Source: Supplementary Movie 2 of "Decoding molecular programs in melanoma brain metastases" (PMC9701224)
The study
The authors profile melanoma brain metastases from patients and grow cell lines from some of them. They ask how two cell-surface proteins, E-cadherin (Ecad) and NGFR, relate to tumour cell state, and whether single cells keep or change that state.

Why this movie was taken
It follows living cultured human melanoma cells carrying a double reporter. The line is probably BMC1-M1, derived from a patient's brain metastasis; the paper names it for the companion movie and not explicitly for this one. Red (RFP) reports activity of the Ecad promoter. Green (GFP) is a 3'-UTR/miRNA reporter that indirectly reports NGFR mRNA stability. The cells also carry a constitutive iRFP label, which is not identified in the frames. Fluorescence is overlaid on a grey transmitted-light image in a single panel. The printed clock runs from 0 d 0 h to 4 d 0 h; the frame interval for this movie is not stated. Scale bar 100 µm.

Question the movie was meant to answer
Does the reporter signal of individual cells stay the same or change over several days in culture?

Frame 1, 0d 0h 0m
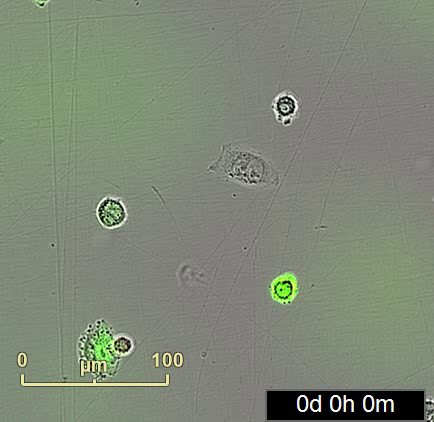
These melanoma cells come from the neural-crest lineage and can, in other work, shift between a more differentiated state, in which E-cadherin supports cell-cell adhesion, and a neural-crest-like state marked by NGFR, linked to slow growth and drug tolerance [PMC5248573]. The double reporter reads the two programs at different levels. RFP follows transcription from the Ecad promoter. GFP carries a 3'-UTR that miRNAs can target, so high GFP suggests weak repression and, indirectly, more stable NGFR mRNA; in a related reporter that GFP is driven by a constitutive viral promoter [PMC8835814], so it does not read NGFR transcription. Both are proteins that must accumulate and decay, so they probably lag behind a state change, and division can dilute them. Following single cells for four days tests whether each holds its state or drifts.

The culture starts sparse and already heterogeneous. One compact, rounded cell has strong GFP and no RFP; the pale rim around it is only the refractive halo of a round cell. A broad, granular cell with a small round body against it has moderate GFP, while a well-spread cell with a visible nucleus shows no clear signal from either reporter. A round, refractile cell has weak GFP, on an uneven background. Another, shrunken and blebbed, lacks clear signal and may be dying or poorly attached. With so few contacts, neighbours probably have little influence on state yet.

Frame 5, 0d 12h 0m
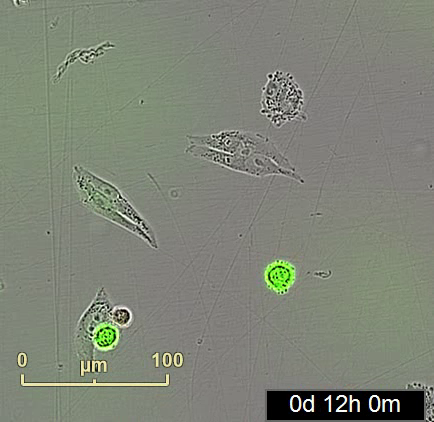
The cells are settling onto the dish and starting to proliferate, with no clear switch of reporter state. The well-spread, reporter-dark cell gives way between 3 and 6 h to two bodies, which become parallel spindles, most simply a division into two still-dark daughters, although mitosis itself was not caught. The weak-GFP round cell flattens, elongates, and resolves by 12 h into two aligned spindles with dim GFP; it may have divided, or begun as a tight pair.

The shrunken, blebbed cell enlarges and spreads from about 6 h, so it was probably still attaching rather than dying. The broad granular cell is really two neighbours of opposite state, since GFP-positive and dark halves, each with its own nucleus, are distinct from 6 h. By 12 h its GFP partner has rounded into a sphere about 16 µm across, from mitotic entry or loosened attachment, and probably looks brighter because its cytoplasm is thicker. The small, brownish round body stays beside them. The isolated GFP-high cell stays round and strongly positive while its footprint grows slightly, from about 310 to 360 µm².

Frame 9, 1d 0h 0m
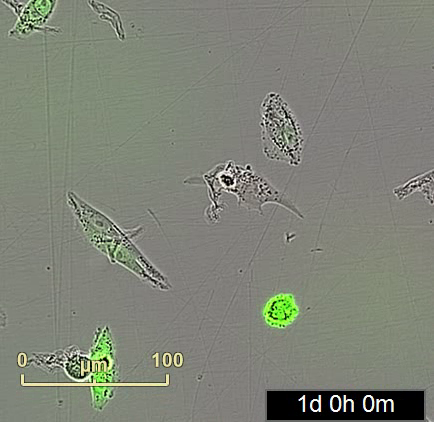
The cells are changing shape faster than reporter state. The GFP-positive cell that had rounded up is spread again by 15 h and forms a bright spindle by 24 h, so it did not detach for good. Two GFP-rich regions at 21 h could be daughters, but overlap with its dark neighbour leaves division unproven. At 24 h that neighbour has itself rounded into a dark sphere about 18 µm across and its flat area is gone, which fits mitotic rounding; the ragged material beside it was already there from 18 h and is probably debris.

The two reporter-dark spindles fare differently. One appears to collapse into a granular mass by 15 h, later leaving a compact body and debris, probably cell death. Its sister stays spread and shows a first trace of RFP around its nucleus from 18 h, just above background and too weak to call a switch.

The aligned pair lengthens but keeps dim GFP, clearer in one cell; a GFP-poor strand lies across it from 21 h, probably adhering debris. The once-blebbed cell becomes elongated and shows two nuclear regions by 21 h, with a faint GFP hint in one, perhaps weakened miRNA repression or simply slow reporter accumulation. The isolated round cell remains strongly GFP-positive and only slightly irregular.

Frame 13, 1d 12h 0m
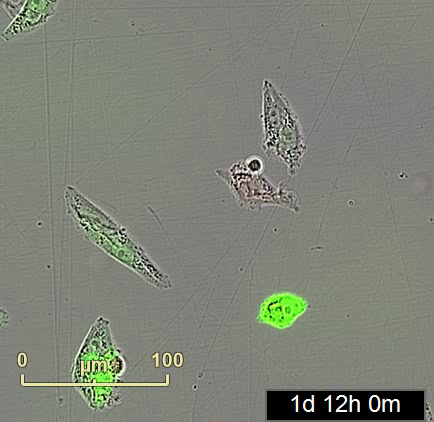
One cell is now switching on the Ecad promoter. The reporter-dark spindle whose sister collapsed gains faint RFP, clear by 3 h and rising at every time point to 12 h. Most of the rise comes while the cell is still spread, so it reflects reporter accumulation. By 12 h the cell has pulled in its long processes, and its thicker cytoplasm may exaggerate the last step. The compact remnant, probably its dead sister, shifts across it. No GFP accompanies the RFP, so this looks like a move from double-negative toward Ecad-positive rather than a swap from the NGFR-linked state.

The isolated GFP-high cell finally flattens, becoming angular from 6 h, yet stays strongly positive: attachment and shape change without loss of the GFP state. The once-blebbed cell is now clearly two apposed bodies, one with faint GFP, but no mitosis was caught. In the aligned pair GFP becomes a little stronger in one cell.

Beside the GFP-positive spindle, the dark neighbour that had rounded is spread again by 3 h, as expected after mitosis, though daughters cannot be counted through the overlap. The brownish round body is separate and still sits on the other flank. By 12 h GFP reaches further across the group, leaving a dark nucleus clear only near one tip.

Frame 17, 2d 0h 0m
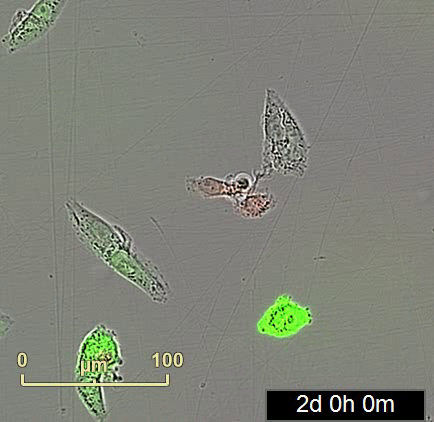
The cell that switched on the Ecad promoter has now probably divided and passed its state to both daughters. It rounds into a compact RFP-positive sphere by 1 d 15 h, leaving a thin process behind, re-spreads by 18 h, and resolves into two RFP-positive bodies by 21 h that are clearly separate by 2 d. The earlier retraction was therefore probably the start of mitotic rounding, though no chromosome plate or cleavage was caught. Inherited protein alone should not increase, yet the summed RFP has more than doubled since 1 d 12 h, so the promoter is probably still active. Neither daughter gains GFP.

One cell of the once-blebbed pair also rounds at 15 h and flattens by 18 h; two nuclei appear on its side by 21 h, so it probably divided as well. Its GFP was clearest while it was thick and is barely visible now, which thinning and dilution between daughters could explain.

The isolated GFP-high cell stays strongly positive and undivided while its footprint widens to about 730 µm². The aligned pair keeps its GFP clearer in one cell. The GFP-positive spindle group shortens and mounds up, with the brownish round body now lying over it. Its dark neighbour can no longer be told apart: dimmer GFP fills the rest of the group.

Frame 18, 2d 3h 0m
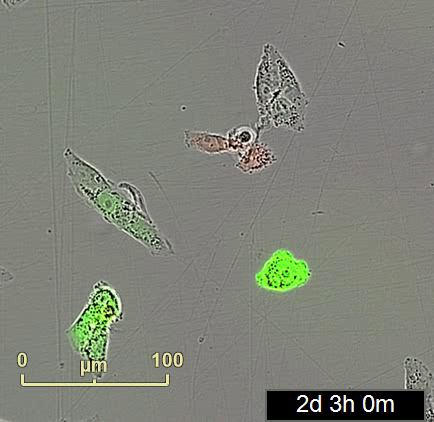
The cells keep their reporter states through these 3 h while their adhesions and edges remodel. The whole field has shifted, so the common displacement is not migration, and the dark cell at the field edge may simply have come into view.

The Ecad-promoter daughters both retain RFP at nearly the same level, one flattening so its nucleus shows while the other stays compact and ragged-edged. This fits continued promoter activity or a stable inherited pool, since 3 h is short for protein turnover.

Beside the GFP-high cell's unchanged signal, the clearest shape change is in the GFP-positive spindle group: it broadens, a thin GFP-containing lamella spreads from one flank, and one end becomes rounded and refractile. It is probably re-spreading, perhaps while a partner rounds, but division is not shown. The brownish, granular spot at that end is the round body that has accompanied this group from the start, not new RFP.

The dark cluster near the Ecad daughters, the once-blebbed lineage, now shows at least three nuclei with clearer boundaries, and its GFP is at its weakest since 1 d. The aligned pair keeps GFP clearer in one cell; the arched, GFP-poor strand beside it is the one that has lain across the pair since 21 h, probably adhering debris rather than a lifting edge.

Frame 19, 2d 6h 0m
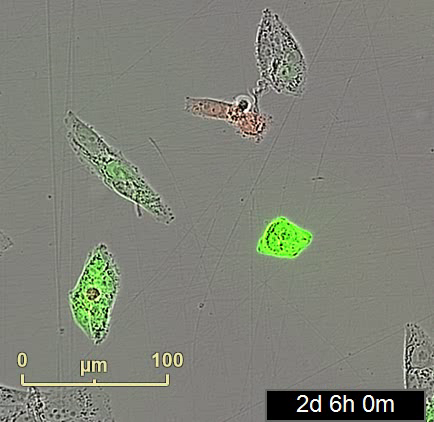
The GFP-positive spindle group completes its re-spreading and keeps its GFP state: the refractile, rounded end has flattened into a broad, angular body with GFP throughout. No mitotic figure is seen, and a faint internal line leaves room for two or more apposed cells. No dark cell remains distinguishable, so the once-dark neighbour has gained GFP, been covered, or been lost; the frames cannot say which. The brownish round body that lay against the group from the start now sits over its centre; it is probably a dead cell or debris, and its tint is not Ecad-promoter activity.

The Ecad-promoter daughters draw together and their RFP brightens, with the summed signal up by about half in 3 h, so the promoter is probably active in both. Their contact fits E-cadherin adhesion, but the reporter cannot show the protein at the junction.

In the once-blebbed cluster, one cell's perinuclear GFP reappears at about three times its level 3 h ago, still faint. The GFP-high cell smooths its lobes into taut corners without dimming. In the aligned pair the GFP-poor strand now pokes out from the opposite side, as loose material would, and one cell keeps the clearer GFP. The field has shifted again, so dark cells and a GFP-positive edge have entered view rather than arisen here.

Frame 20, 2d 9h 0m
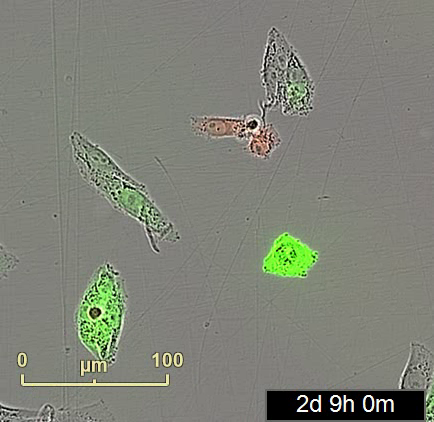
One cell of the once-blebbed cluster is turning up its GFP. Its perinuclear signal has doubled in 3 h and is now well above anything this lineage has shown, including while it was rounded, so reporter is probably accumulating as miRNA repression weakens rather than merely looking brighter in thicker cytoplasm. The cluster now shows four nuclei, and the other three lie in dark cytoplasm, which fits the probable division after the rounding at 1 d 15 h. A cleft opens between their trailing ends.

The Ecad-promoter daughters stay in contact beside the compact remnant, and their RFP brightens again without GFP. The ragged daughter now reveals a rounded nucleus, and its sister shows clear nucleoli, so both look like intact interphase cells, supporting completed division.

The GFP-high cell flattens further, to about 800 µm², pushing out new corners while its granules gather around the nucleus. It stays strongly positive and undivided. The aligned pair still shows two nuclei, with GFP clearer in one cell; the GFP-poor strand juts further from its flank. The GFP-positive spindle group holds its broad shape and signal, and a persistent line along one flank still leaves a second apposed cell possible.

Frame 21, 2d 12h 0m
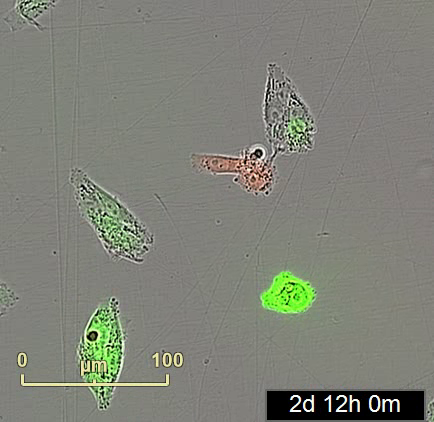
In the once-blebbed cluster one cell keeps raising its GFP. Perinuclear signal climbs for a third successive time point, about half as strong again as 3 h ago though the cell is no narrower, which favours real reporter accumulation, probably through weaker miRNA repression. The neighbouring nuclei stay in dark cytoplasm. The cleft between the trailing ends has closed, so the separation I noted at 2 d 9 h was only transient.

The aligned pair contracts: its long ends draw in and the cells shorten into a broader, granular sheet whose boundary is hard to follow, with GFP still dim. Rounding for division could look like this, but no mitotic figure is visible. The GFP-poor strand now lies along its edge. The GFP-positive spindle group does the opposite, drawing out tapered ends without losing signal.

The ragged Ecad-promoter daughter broadens against its sister. Summed RFP rises by about a quarter, and the slender daughter has caught up with the other, so both are accumulating reporter. The GFP-high cell pulls in some corners but stays strongly positive; its yellowish perinuclear spots are bright granule edges seen through strong GFP, and it shows no RFP.

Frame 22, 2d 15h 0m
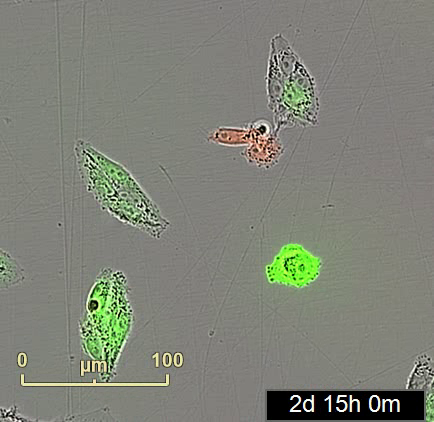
The aligned pair has become a cluster. As it reverses its contraction and draws out tapered ends, at least three nuclei are now distinguishable where two were clear at 2 d 9 h, so one or both cells probably divided around the contraction, although cleavage was not caught. GFP is spread unevenly and has begun to brighten in a cell along one flank.

The once-blebbed cluster keeps one GFP-positive cell among three nuclei in dark cytoplasm that fill its tip and flanks. Perinuclear GFP rises again, more slowly, and now covers a slightly wider area, so reporter accumulation continues in that cell alone.

In the GFP-positive spindle group, a smooth-edged, GFP-containing body now stands out along one flank with its own nucleus, making a second apposed cell more likely.

The slender Ecad-promoter daughter pulls in its free end and looks brighter, but the pair's summed RFP is unchanged over these 3 h, so thickening probably accounts for it. The GFP-high cell reshapes its edge but remains strongly positive and undivided.

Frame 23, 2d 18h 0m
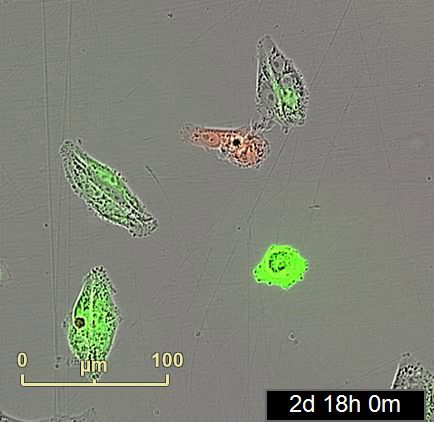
One cell of the aligned cluster is gaining GFP. Along one flank its signal rises by about a third in 3 h while the other cells stay dim, and the whole cluster's GFP rises too, so reporter is accumulating rather than only being concentrated by thickness. Weaker miRNA repression in that cell is the simplest reading.

The Ecad-promoter daughters spread against each other and stay RFP-positive and GFP-negative. The slender one reverses its contraction, pushing a thin, barely fluorescent lamella from its free end while its nucleus and nucleoli show clearly. Its RFP looks no stronger now that it is flatter, which supports thickening as the cause of the rise at 2 d 15 h. The compact remnant has moved from their outer edge to the contact zone with a smaller halo. It may be lying on the cells or being engulfed; uptake is not shown.

In the once-blebbed cluster, GFP now runs as a strand between dark neighbours toward the tip, probably a process of the same positive cell rather than reporter switching on in others. The GFP-positive spindle group narrows, and a long internal line strengthens the case for two apposed cells. The GFP-high cell stays strongly positive and undivided.

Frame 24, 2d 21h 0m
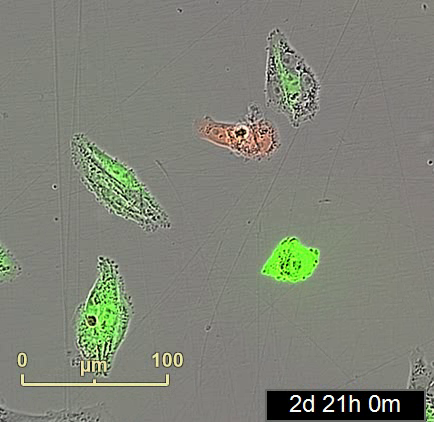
The cells rearrange their contacts while two reporters keep building up. In the once-blebbed cluster, the GFP-positive cell elongates between its dark neighbours: its signal shifts from one flank to the middle and runs almost to the tip, with dark nuclei on both sides. Its peak is hardly changed, which supports one positive cell reshaping rather than GFP switching on in its neighbours.

The ragged Ecad-promoter daughter had frayed processes reaching that cluster. A clear gap now separates them, and only a granular, almost non-fluorescent tuft remains, probably a retracting protrusion. Brief proximity to a GFP-positive neighbour brought no visible GFP into the daughters, whose summed RFP rises by about a fifth. The compact remnant between them has a full bright halo again, making engulfment less likely; it probably lies on top.

The GFP-high cell pushes out broader corners as its perinuclear granules disperse, without dimming or dividing. In the aligned cluster the flank cell brightens again, by roughly a fifth, and a sharper boundary now separates it from its dim neighbours. The GFP-positive spindle group extends a blunt process; its long internal line is less distinct, so its cell count remains uncertain.

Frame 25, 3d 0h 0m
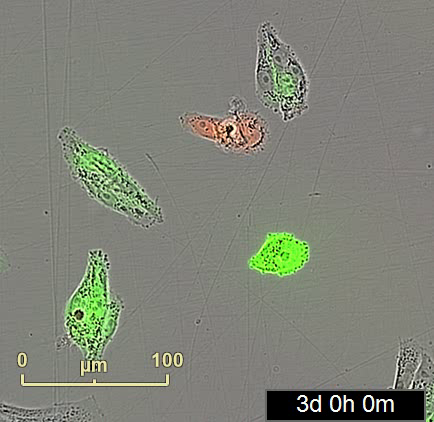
The GFP-positive spindle group now resolves into at least two cells that share a reporter state. A smaller cell with its own outline and nucleus bulges from the flank of the larger cell that carries the dark round body. Both contain GFP, dimmer in the smaller one, which may be thinner or hold less reporter. They could be sisters from an earlier rounding, but cleavage was never seen, and one could descend from the neighbour that began dark.

In the once-blebbed cluster, the GFP-positive cell draws its strand back from the tip and compacts around one nucleus, while the neighbouring nuclei stay in dark cytoplasm. This again favours one reshaping cell over spreading reporter activation.

The Ecad-promoter daughters keep contact and clear nuclei, and their RFP strengthens further; the granular tuft is now rounder but still attached, so its retraction is incomplete. In the aligned cluster the positive cell's GFP is broken into streaks by overlapping cells and its peak dips, while the cluster's total GFP holds, so this is rearrangement rather than loss. The GFP-high cell becomes asymmetric, with granules crowded to one side of its nucleus, and remains bright and undivided at about 900 µm², three times its starting footprint.

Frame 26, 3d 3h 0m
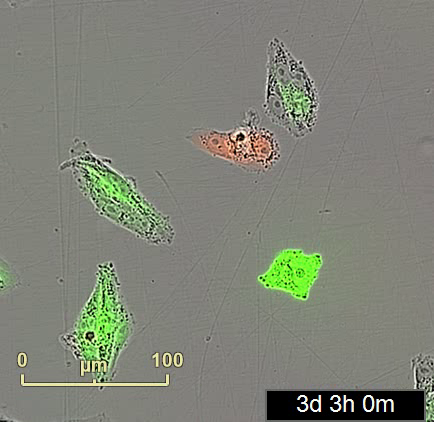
The GFP-high cell re-tensions itself between new adhesions without leaving its reporter state. Its asymmetric outline becomes four-cornered with inward-curving edges, as expected when actomyosin pulls between a few anchored points, its granules spread out again, and its footprint widens by about a tenth. It stays bright, undivided and without RFP.

The Ecad-promoter daughters spread a smooth, RFP-containing lamella along their shared outer side, so their boundary is harder to follow although two nuclei remain clear. The compact remnant slides to their opposite edge with its bright halo intact, which further disfavours engulfment. The granular tuft remains attached, so its retraction has stalled.

In the GFP-positive spindle group, the smaller cell flattens against the larger and its GFP nearly matches its neighbour's; a ragged, barely fluorescent protrusion or debris enlarges on the other flank. In the aligned cluster the positive cell's GFP rises again, to about twice its level at 2 d 12 h, beside dim neighbours. A thin, GFP-poor strand lies across one end of it, resembling the loose one seen earlier. In the once-blebbed cluster, GFP stays concentrated in one cell, its neighbours still dark.

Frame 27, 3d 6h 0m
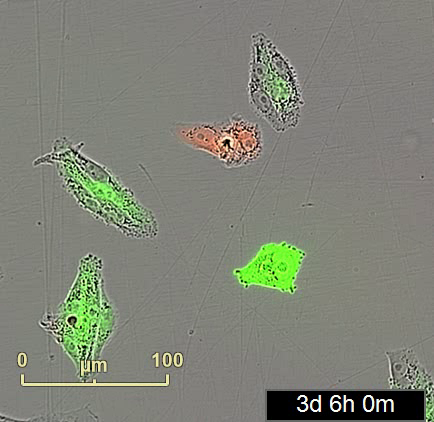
The aligned cluster shows its mixed states more plainly. A flank cell with a clear nucleus in almost GFP-free cytoplasm separates from the central GFP strip, and at least one other nucleus lies along the opposite, dimmer flank. The strip brightens again, so one cell is still accumulating GFP while its neighbours, probably including its sister, do not. The GFP-poor strand at the cluster's end now projects further from it.

The once-blebbed cluster has a similar arrangement, with three nuclei in dark cytoplasm around one GFP-positive centre, whose thin strand again reaches toward the tip. Its GFP has levelled off.

The Ecad-promoter daughters withdraw their smooth outer lamella into a granular edge, and the tuft shrinks to a stub, so its stalled retraction has resumed. Their RFP rises by about a tenth, with the compact remnant back at their contact. The GFP-high cell draws out one corner and widens further; the yellowish spots near its nucleus are granule edges seen through strong GFP, and its cytoplasm shows no RFP. The spindle group's internal boundary sharpens with GFP on both sides.

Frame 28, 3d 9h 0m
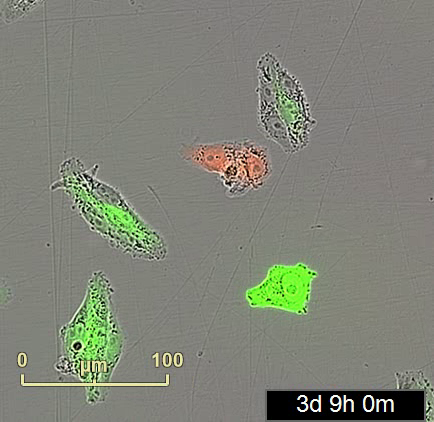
The Ecad-promoter daughters remodel their shared edge while their RFP continues to rise, by about 15% in summed signal. Their tuft is barely distinguishable, so it has retracted or lies out of focus, while a ragged, almost RFP-free protrusion appears on the opposite side, beside the compact remnant. The remnant loses its bright halo and looks like a dark granular body. Engulfment is possible, but its halo has shrunk and recovered before, so a change in height or focus is equally likely. Both daughters show clear nucleoli.

The GFP-high cell blunts its drawn-out corner as its granules disperse, exposing a large interphase nucleus with a prominent nucleolus. It has not entered mitosis, and its signal is undimmed although it now covers almost four times its starting area.

In the aligned cluster, GFP still follows a bright central strip beside a dark flank nucleus, supporting the mixed-state reading; the GFP-poor strand at its end stays in place. The once-blebbed cluster's GFP strand toward the tip becomes less distinct, but its positive centre remains. The spindle group stays GFP-positive as its ragged flank material compacts.

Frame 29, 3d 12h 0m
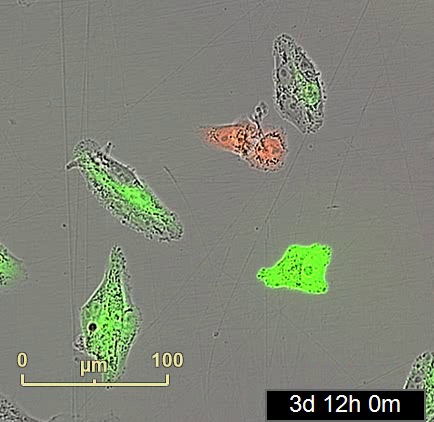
The Ecad-promoter daughters loosen their broad contact without losing RFP. A pale, almost RFP-free cleft opens between their bodies, and one daughter compacts with its granules ringed around the nucleus, as if drawing in its cytoplasm; the other stays tapered with a clear nucleus. Their ragged protrusion has gone, and a chain of refractile, RFP-poor vesicles juts from the opposite side of the cleft, toward the once-blebbed cluster. It sits where the granular tuft was at 3 d, so it is probably that tuft seen again, and the tuft's retraction was not complete. The compact remnant is no longer recognisable as one body among the granules; it may have fragmented, and engulfment of pieces can be neither shown nor excluded.

In the once-blebbed cluster, the GFP strand has nearly gone and signal gathers around one nucleus beside dark neighbours, another reshaping of the same positive cell. The aligned cluster's dark flank cell now has a sharper outline against the GFP strip, which is slightly brighter again. The spindle group narrows one end with GFP intact, and the GFP-high cell regathers its granules beside its nucleus, still bright and undivided.

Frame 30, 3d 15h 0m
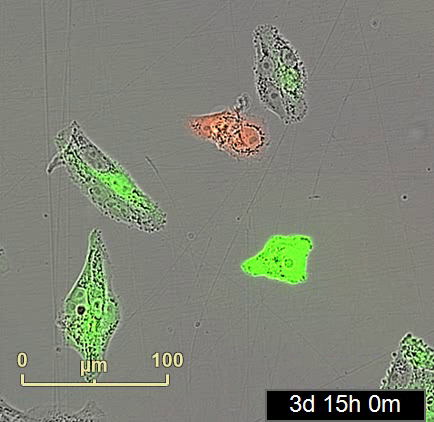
The aligned cluster sorts further into cells of different reporter state. GFP draws into a narrow strip, brightest at mid-length, while one nucleus shows in nearly GFP-free cytoplasm along one flank and a large nucleus and probably another lie in dim cytoplasm along the other. That suggests about four cells, as expected if both cells of the original pair divided, with only one strongly GFP-positive. The dim signal on the flank could be low reporter or spill from the overlapping positive cell.

The Ecad-promoter daughters close the cleft, so their loosening was temporary. One nucleus stands out within a ring of granules, with a clear nucleolus, and both cells keep strong RFP. The vesicle chain shortens to a small cluster, still outside them.

The GFP-positive spindle group now shows probably four nuclei, all in GFP-containing cytoplasm: two beside the dark round body, one central and one in the flank cell. It is therefore a small colony that grew from a GFP-positive cell and a dark one, yet has no dark member left. The once-blebbed cluster keeps its single positive centre, and the GFP-high cell smooths its edge, still bright and undivided.

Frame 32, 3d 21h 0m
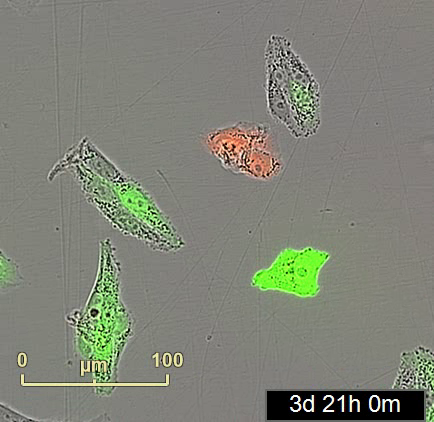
The aligned cluster now separates its reporter states by cell: GFP fills one spindle-shaped cell with its own nucleus, clear from 18 h, while most neighbouring cytoplasm stays dark or dim. The positive cell reaches the cluster's outer edge. Its peak GFP has stopped rising and eases slightly as the cell flattens out of the overlap. The GFP-poor strand still hangs from one end.

The Ecad-promoter daughters pack closer, turning from an end-to-end pair into a shorter, broader one, and their summed RFP is about 15% higher than at 3 d 15 h. The vesicle cluster persists at 18 h but is replaced by a pale, ragged fringe by 21 h; it may have dispersed or lie against a new protrusion.

In the GFP-positive spindle group, the refractile, GFP-poor debris that has clung to one flank since about 3 d is bulkier and lies beside the dark round body by 21 h; the cells keep their signal, so it says nothing of their state. The once-blebbed cluster's positive cell spreads its GFP more diffusely, whereas the GFP-high cell stays bright and undivided.

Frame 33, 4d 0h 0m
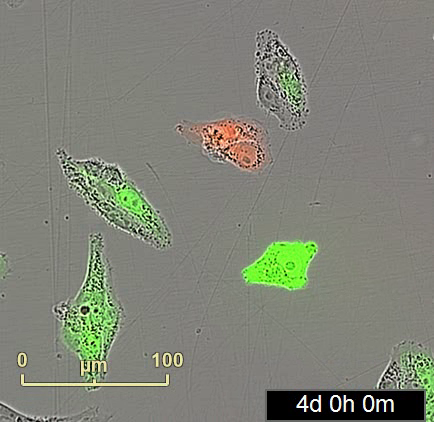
The Ecad-promoter daughters re-spread and reach their strongest RFP. One extends a tapered process containing weaker RFP, probably because it is thin, while the ragged fringe on the pair's side facing the once-blebbed cluster gives way to a smoother, faintly RFP-positive margin. Their summed RFP is now about six times that at 2 d, far more than inherited protein could supply, so the promoter has stayed active. The rounder one shows a clear nucleus and nucleolus.

The aligned cluster has lost the GFP-poor strand from its end, leaving a straight, tapered tip, with GFP still strongest in one cell. The once-blebbed cluster keeps its positive centre beside dark neighbours. The spindle group holds GFP as its flank debris compacts. The GFP-high cell disperses its granules and rounds one corner, still bright and undivided, at about 1200 µm², four times its starting footprint.

Over four days, strong reporter states outlast large shape changes, while dark or dim lineages change. One dark cell became RFP-positive and both probable daughters kept it; single cells in two other lineages gained GFP beside neighbours that did not. No followed cell swaps between GFP and RFP. Reporter stability could still hide brief changes in the underlying programs.

